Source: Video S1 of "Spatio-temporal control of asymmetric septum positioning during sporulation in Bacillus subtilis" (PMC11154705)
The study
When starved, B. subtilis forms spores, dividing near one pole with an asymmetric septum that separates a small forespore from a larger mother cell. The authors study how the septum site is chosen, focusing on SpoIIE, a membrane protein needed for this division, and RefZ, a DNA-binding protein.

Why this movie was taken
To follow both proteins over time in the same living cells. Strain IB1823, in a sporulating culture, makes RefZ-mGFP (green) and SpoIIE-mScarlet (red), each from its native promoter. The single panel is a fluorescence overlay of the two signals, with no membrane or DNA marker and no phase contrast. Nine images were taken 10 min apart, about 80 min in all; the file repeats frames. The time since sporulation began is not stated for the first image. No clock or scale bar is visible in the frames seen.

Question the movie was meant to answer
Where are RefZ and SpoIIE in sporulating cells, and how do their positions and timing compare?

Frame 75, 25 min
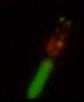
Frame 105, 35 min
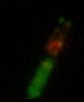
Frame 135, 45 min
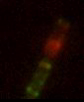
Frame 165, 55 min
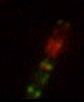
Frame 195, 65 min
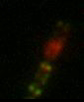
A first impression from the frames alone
Diffuse RefZ pool collapses mostly within one imaging step, leaving polar foci behind. Seen: RefZ-mGFP fills the lower cell to about 41 min. By 45 min the haze has dropped sharply and discrete polar foci remain; by 55 min the haze is thinner and the foci stand out more. The 41 min frame has the same pattern as 35-36 min but looks brighter, so part of the dimming I reported at 35 min may be encoding or display, which makes the 41-45 min drop more abrupt. The polar foci do not gain enough to account for the lost haze. The upper cell's RefZ dims too, but much less. Inference: regulated RefZ turnover or dilution-free loss near the time of polar division, or leakage of unbound protein from a damaged cell. The foci and the later SpoIIE band argue against simple lysis. Neither the background nor the expected polar RefZ pattern explains a loss of the free pool.

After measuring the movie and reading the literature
RefZ haze gives way to spots near division
In the one filmed bacterium that changes, evenly spread RefZ gives way to spots at one pole and at the SpoIIE band; whether any RefZ is lost cannot be told, because the green picture dims in the neighbouring cell too, and the paper's own figure shows the same change in three other cells.

What could not be tested comes first: with one changing cell and no raw, fixed-exposure images or bleaching control, neither loss nor conservation of RefZ can be proved, and no mechanism was tested.

The movie shows two end-to-end Bacillus cells with green RefZ and red SpoIIE. The upper is already patterned; the lower starts filled with diffuse RefZ. The first reader saw that haze vanish between two images and proposed removal of free RefZ. The file has only nine images, each repeated, so the supposed brightening between '36' and '41' minutes compares an image with itself.

The pattern change is real in the one cell that could show it. Mid-body green falls from 77 to 36 display units in the largest step, within a decline from 116 to a plateau near 23. RefZ becomes focal: septal-site brightness goes from 1.2 to 3.5-3.7 times the haze over two intervals, as the SpoIIE peak rises. The upper cell's ratio does not lastingly change, and simulated sharpening, blurring or background subtraction cannot mimic the change without distorting the upper cell.

Disappearance is another matter. In the same step the upper cell's RefZ features lose 26-43%, and black level varies between images. Scaled to three of five upper-cell references, lower-cell total green stays within about 13%; with the other two it drops 9-32%, and over the whole movie it declines with most references. So the foci may account for the missing haze, or a modest loss may accompany them.

The best reading, about 70% likely, is redistribution with general dimming. In the source paper's Fig. 5C, three of three RefZ-positive cells make the same change and stay phase-dark, against lysis. Fig. 6 finds RefZ dispersed in 96% of cells without SpoIIE against 17% of wild type. Three facts pull the other way: those three cells change in one interval, which suggests an imaging contribution; the middle one had SpoIIE 20 minutes earlier while its RefZ was still hazy; and 79 of 413 stage II cells stay diffuse. The single-time blot, mainly intact fusion, does not settle turnover.

The transition is thus already displayed in the paper, and an independent paper describes RefZ redistributing around polar division. Only a display-unit trace of one cell is added. Fixed-exposure imaging of many cells, aligned to SpoIIE arrival, would decide whether RefZ is lost.

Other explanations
1. Specific loss or turnover of free RefZ, with or without redistribution (about 15%). For: 9-32% drop with 2 of 5 references at this step; lower total also declines over the longer span. Against: 3 of 5 references show little or none; the neighbour dims in the same step; blot at hour 3 is mainly full-length with faint lower bands in wild type, one time point, so turnover is neither shown nor excluded.

2. Wholly display, focus or bleaching (about 10%). For: background and clipping change per image; 3 of 3 Fig. 5C cells change in the same interval and the pictures become crisper. Against: the upper-cell control and the blur, sharpen and subtraction simulations; hazy and focal cells coexist in one SIM field, Fig. 4B.

3. Lysis or leakage (about 3%). Against: foci and SpoIIE persist to the end; 3 of 3 comparable cells in Fig. 5C stay phase-dark. No phase image or dye for this cell.

4. Dilution or movement out of frame (about 2%). Against: shifts about 1 pixel per step. The lower pole is near the frame edge, and growth was not measured.

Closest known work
Nearest: PMC11154705 (source, opened). Same strain, proteins and transition, shown in Fig. 5C and scored in Figs 4 and 6. Left as new: only a display-unit intensity trace for one cell.

PMC6657595 (opened at selected passages): RefZ-GFP foci near poles before division become less apparent as RefZ coalesces near midcell; redistribution, no depletion described. It cites the original RefZ-GFP localization study, which my searches did not return; I know it only through these summaries.

PMC4714977 (opened at selected passages): FtsH degrades SpoIIE, a different, membrane protein, around polar division; precedent only.

PMC6084994 (opened at RefZ passages): RefZ affects septum position; no RefZ fusion dynamics in those passages.

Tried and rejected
Repeated frames: '36' and '41 min' are one image. Drift: about 1 pixel per step. Scaling: five upper-cell references plus unscaled, two gammas, three black offsets; the haze falls relative to the reference in every one, while net loss at the step depends on the reference. Upper-cell body and total are probably less reliable because dim green is clipped (total ratio jumps 3.13 to 5.01 to 2.98 at the clipped 30 min image), but they are reported. Sharpening, blurring and uniform subtraction do not turn one state into the other without wrongly changing the upper cell. Fig. 5C could only be judged by eye (figure files not in the sandbox). Two scripts failed (import; permission) and the analyses were rerun.

